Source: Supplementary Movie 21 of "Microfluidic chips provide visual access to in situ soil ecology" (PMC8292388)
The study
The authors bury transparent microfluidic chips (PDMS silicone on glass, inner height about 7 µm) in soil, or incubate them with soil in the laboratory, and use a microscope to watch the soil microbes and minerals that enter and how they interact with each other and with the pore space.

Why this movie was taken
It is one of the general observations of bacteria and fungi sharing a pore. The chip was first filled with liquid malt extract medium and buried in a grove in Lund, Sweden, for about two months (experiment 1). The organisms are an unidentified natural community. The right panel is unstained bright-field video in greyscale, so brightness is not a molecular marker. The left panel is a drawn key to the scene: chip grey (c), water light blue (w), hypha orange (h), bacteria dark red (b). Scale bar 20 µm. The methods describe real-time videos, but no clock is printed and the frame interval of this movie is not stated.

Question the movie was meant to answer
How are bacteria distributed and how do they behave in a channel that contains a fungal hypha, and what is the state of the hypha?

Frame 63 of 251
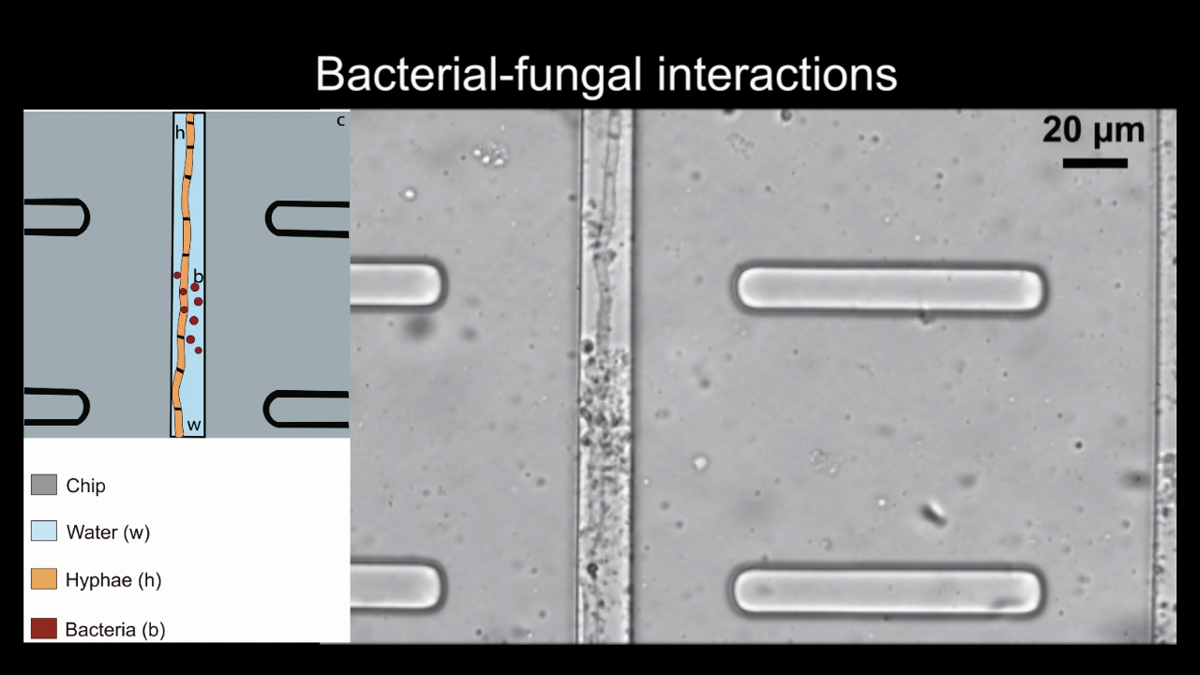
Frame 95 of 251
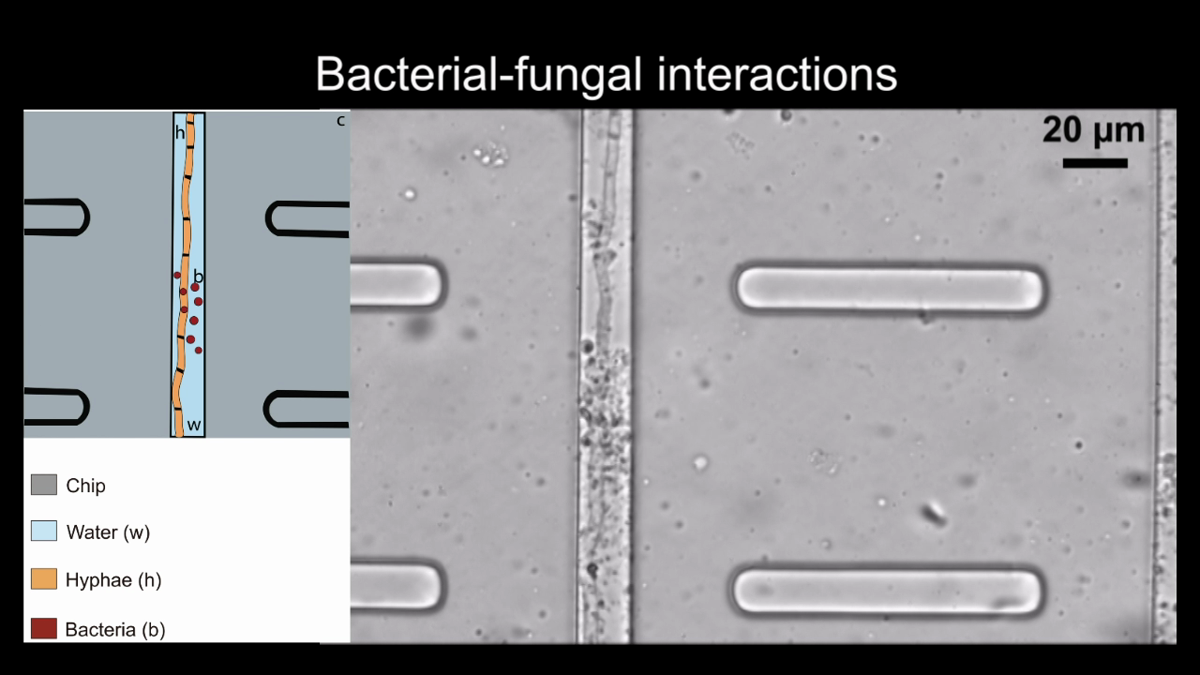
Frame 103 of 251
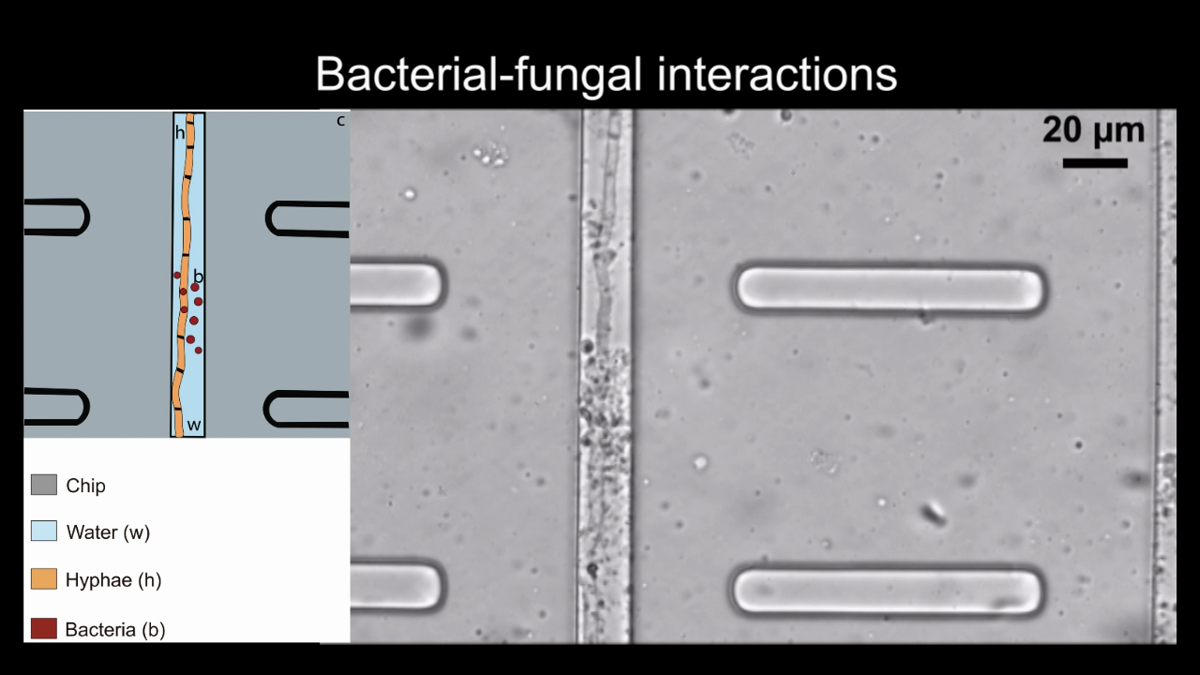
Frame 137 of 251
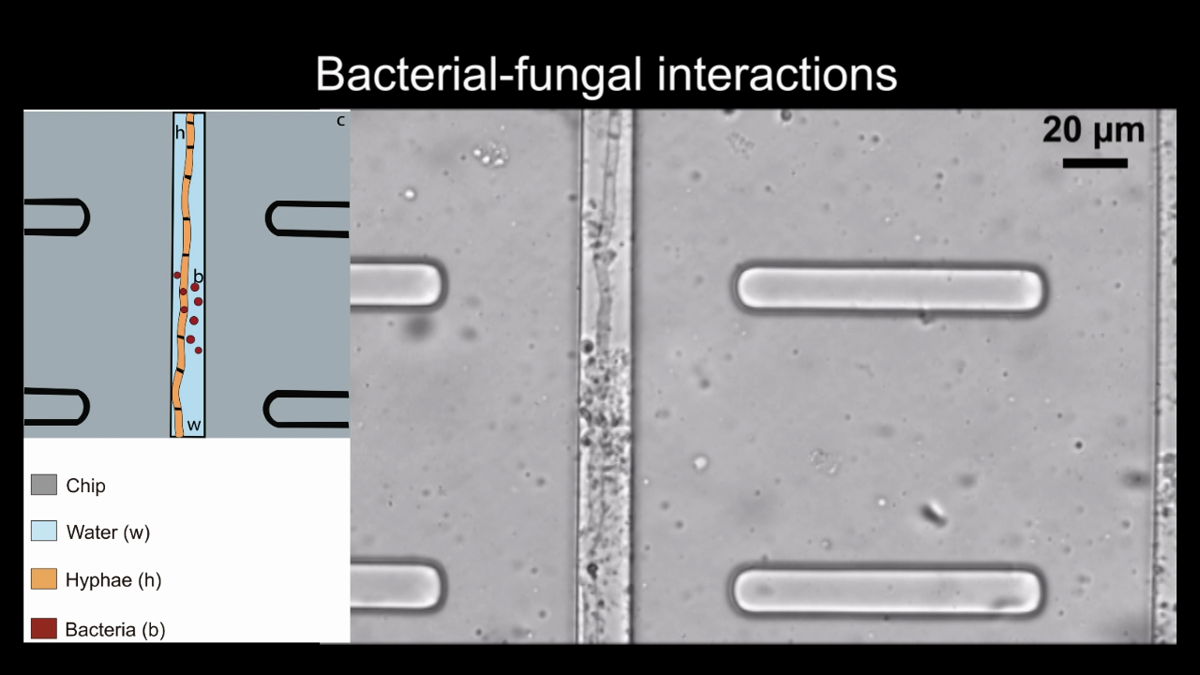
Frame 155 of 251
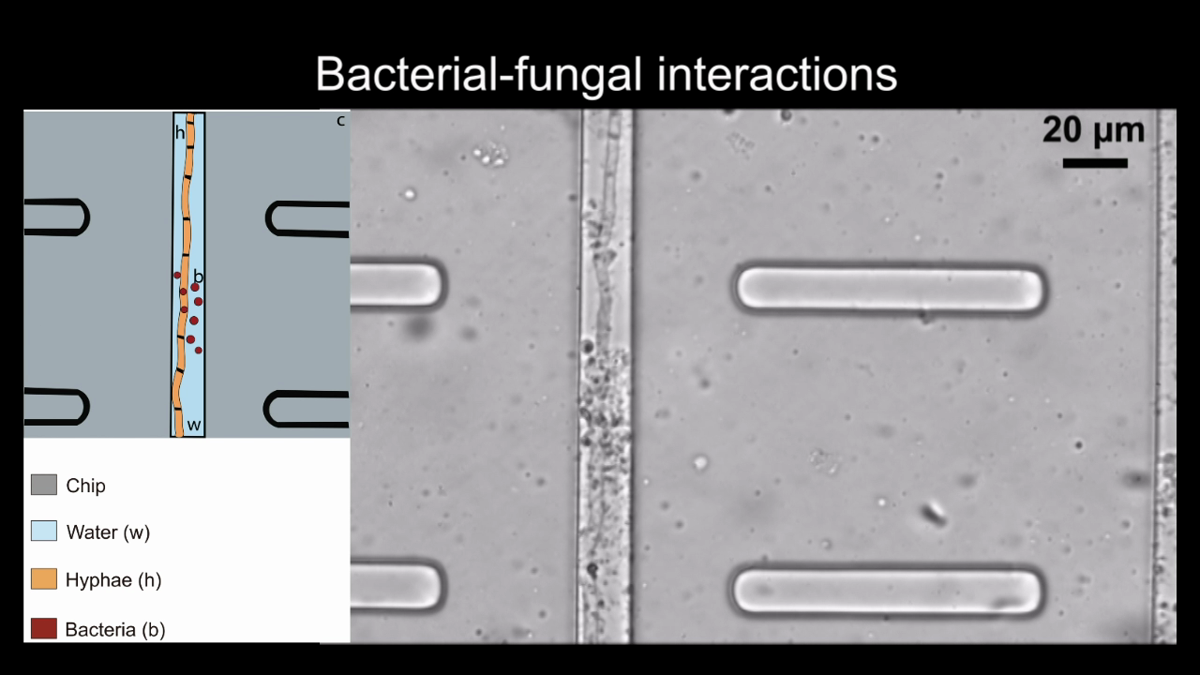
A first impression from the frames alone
Small bodies, probably motile bacteria, shuttle in both directions inside a fragmented hypha. Seen: the notes record separate faint bodies running about 8-13 µm toward the break (frames 53-61, 64-81, 147-155, 200-212) and back toward the septum (155-163, 182-192, 224-231). Some bodies stay parked while neighbours move. Established: streaming carries cytoplasm together, and Brownian motion does not move a micrometre-sized particle 10 µm in a fraction of a second. Inference: these are bacteria swimming in an emptied hyphal tube, so the hypha acts as a narrow pore as well as a surface. The authors' key draws bacteria beside the hypha, not in it. The speed depends on an unstated frame interval, and bodies just above or below the tube are not excluded.

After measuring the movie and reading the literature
Bacteria probably swim inside a broken fungal thread
In one hypha in one short clip from a soil-buried chip, small rod-shaped bodies, very probably bacteria, run along the emptied inside of a broken fungal thread about 3 µm wide; runs toward the broken end are clear, and return runs are seen but less certain.

A hypha in a malt-filled channel, buried for about two months, has broken into pieces. The paper uses the clip to show bacteria gathering around fractured cells. Are some of them also inside?

Two needed tests cannot be run: a depth section, and a stain or inhibitor to show that the bodies are bacteria that swim. And one part of the claim came out weak. None of the three runs said to go back toward the septum passes alone (p = 0.08-0.22), though the three together do (p = 0.038), and an unguided scan does not find that direction (p = 0.10). The frame strips do show such a run at 182-192, so I call it likely, not shown.

The other direction is firm. All four of the first reader's four runs toward the break beat 500 shuffles of the distinct images (p = 0.002-0.03), and a scan that knows nothing of them agrees. They cover roughly 10-15 µm, far more than diffusion allows in real time. Only 96 of the 251 frames are distinct images; I had first counted 147 and an early null test was biased by the repeats.

The bodies keep within the tube. On distinct images, 128 detections lie between the walls and 3 at their outer edge; synthetic bodies placed at the walls are found as often as those in the middle, so the empty edge is real. Swimmers above or below a 3-µm tube in a 7-µm channel should cross that edge. Lumen bodies have nearly the size of those swimming in the open water, though a little longer and fainter. In one case a body stays put while another passes, against flow or streaming, although the two images merge briefly. By eye, one body leaves through the break and one enters.

Of four other movies opened, none repeats it: hyphae in Movies 6 and 22 are still, Movie 5 flickers weakly over an unbroken hypha and is ambiguous, and the malt succession series has no usable motion.

The nearest published result is the paper's own accumulation around the hypha. Entry of bacteria into living hyphae and swimming along their outside are known. What is left as new is a live view of probable bacteria moving inside one dead-looking hypha: one hypha, one short clip. Confocal sections with wall and DNA stains would decide it.

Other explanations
1. Bacteria above or below the tube (channel about 7 µm high, lumen 3 µm). Against: 3 edge detections to 128 between the walls, with 149-161 of 168 recovery of synthetic bodies there. For: no z-section; the very different water counts (40 right, 4 left) show the outside is unevenly visited; Movie 5 shows flicker over an unbroken hypha that may be just this. About 0.10.
2. Organelles or vesicles in a living hypha, or one-way flow toward the break. For: the clearest runs are all break-ward. Against: one body stayed still while another passed; the compartment is pale and beside a break; bodies look like free bacteria. About 0.06.
3. Brownian granules. Against: 10-15 µm runs; even at an unknown clock, diffusion of a 1-µm body would need minutes per run (11.6 µm rms needs about 150 s at 0.44 µm²/s), against a Methods statement of real-time video. About 0.01.
4. Repeated frames, drift or compression. Repeats are real (96 of 251 distinct) and inflated my first null test in a check, but the result stands after removal; PDMS gives 0 lines. About 0.01.

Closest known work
Nearest: PMC8292388 (source, opened): same clip, bacteria around a fragmented hypha as necromass users. New here: bodies moving inside the lumen.
PMC4166002 (opened, passages): Burkholderia rhizoxinica invades living Rhizopus hyphae with chitinolytic enzymes. Same: bacteria inside hyphae. Differs: living host, specific symbiont, entry through the wall.
PMC5780524 (opened, passages): Serratia swims in the liquid layer outside Mucor hyphae. Same: live swimming along hyphae. Differs: outside, living fungus.
PMC4038436 (opened, passages): live imaging of motile bacteria-like particles inside banana cells. Differs: plant, jitter resembling Brownian motion.
PMC10463477 (opened, word search returned references only); PMC5361626, PMC9051524 (abstracts only): endohyphal bacteria in cultured fungi.
Ten searches found no film of bacteria swimming in an emptied hypha; they cover open titles and abstracts only. Left as new: a live view, in one hypha from buried soil-chip pore space, of probable bacteria running within the lumen.

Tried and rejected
A nearest-neighbour linker gave 8 lumen runs, within its shuffle range of 5-16: rejected. The first line scan printed no counts. The second beat its shuffles, but its shuffling broke up repeated images and favoured the real data, and its 27 top lines overlap heavily; replaced by checks. At the loosest threshold (-3) the new scan also shows no excess in either direction (16 down vs null 15.5, 14 up vs 15.1). The estimate of 147 new frames and a 15-fps camera is withdrawn. The darker compartments below the break fluctuate (SD 4.3 and 3.7 against 1.0-1.5 in water) but are too crowded to track; no claim is made about runs there. Exits and entries were not counted systematically.

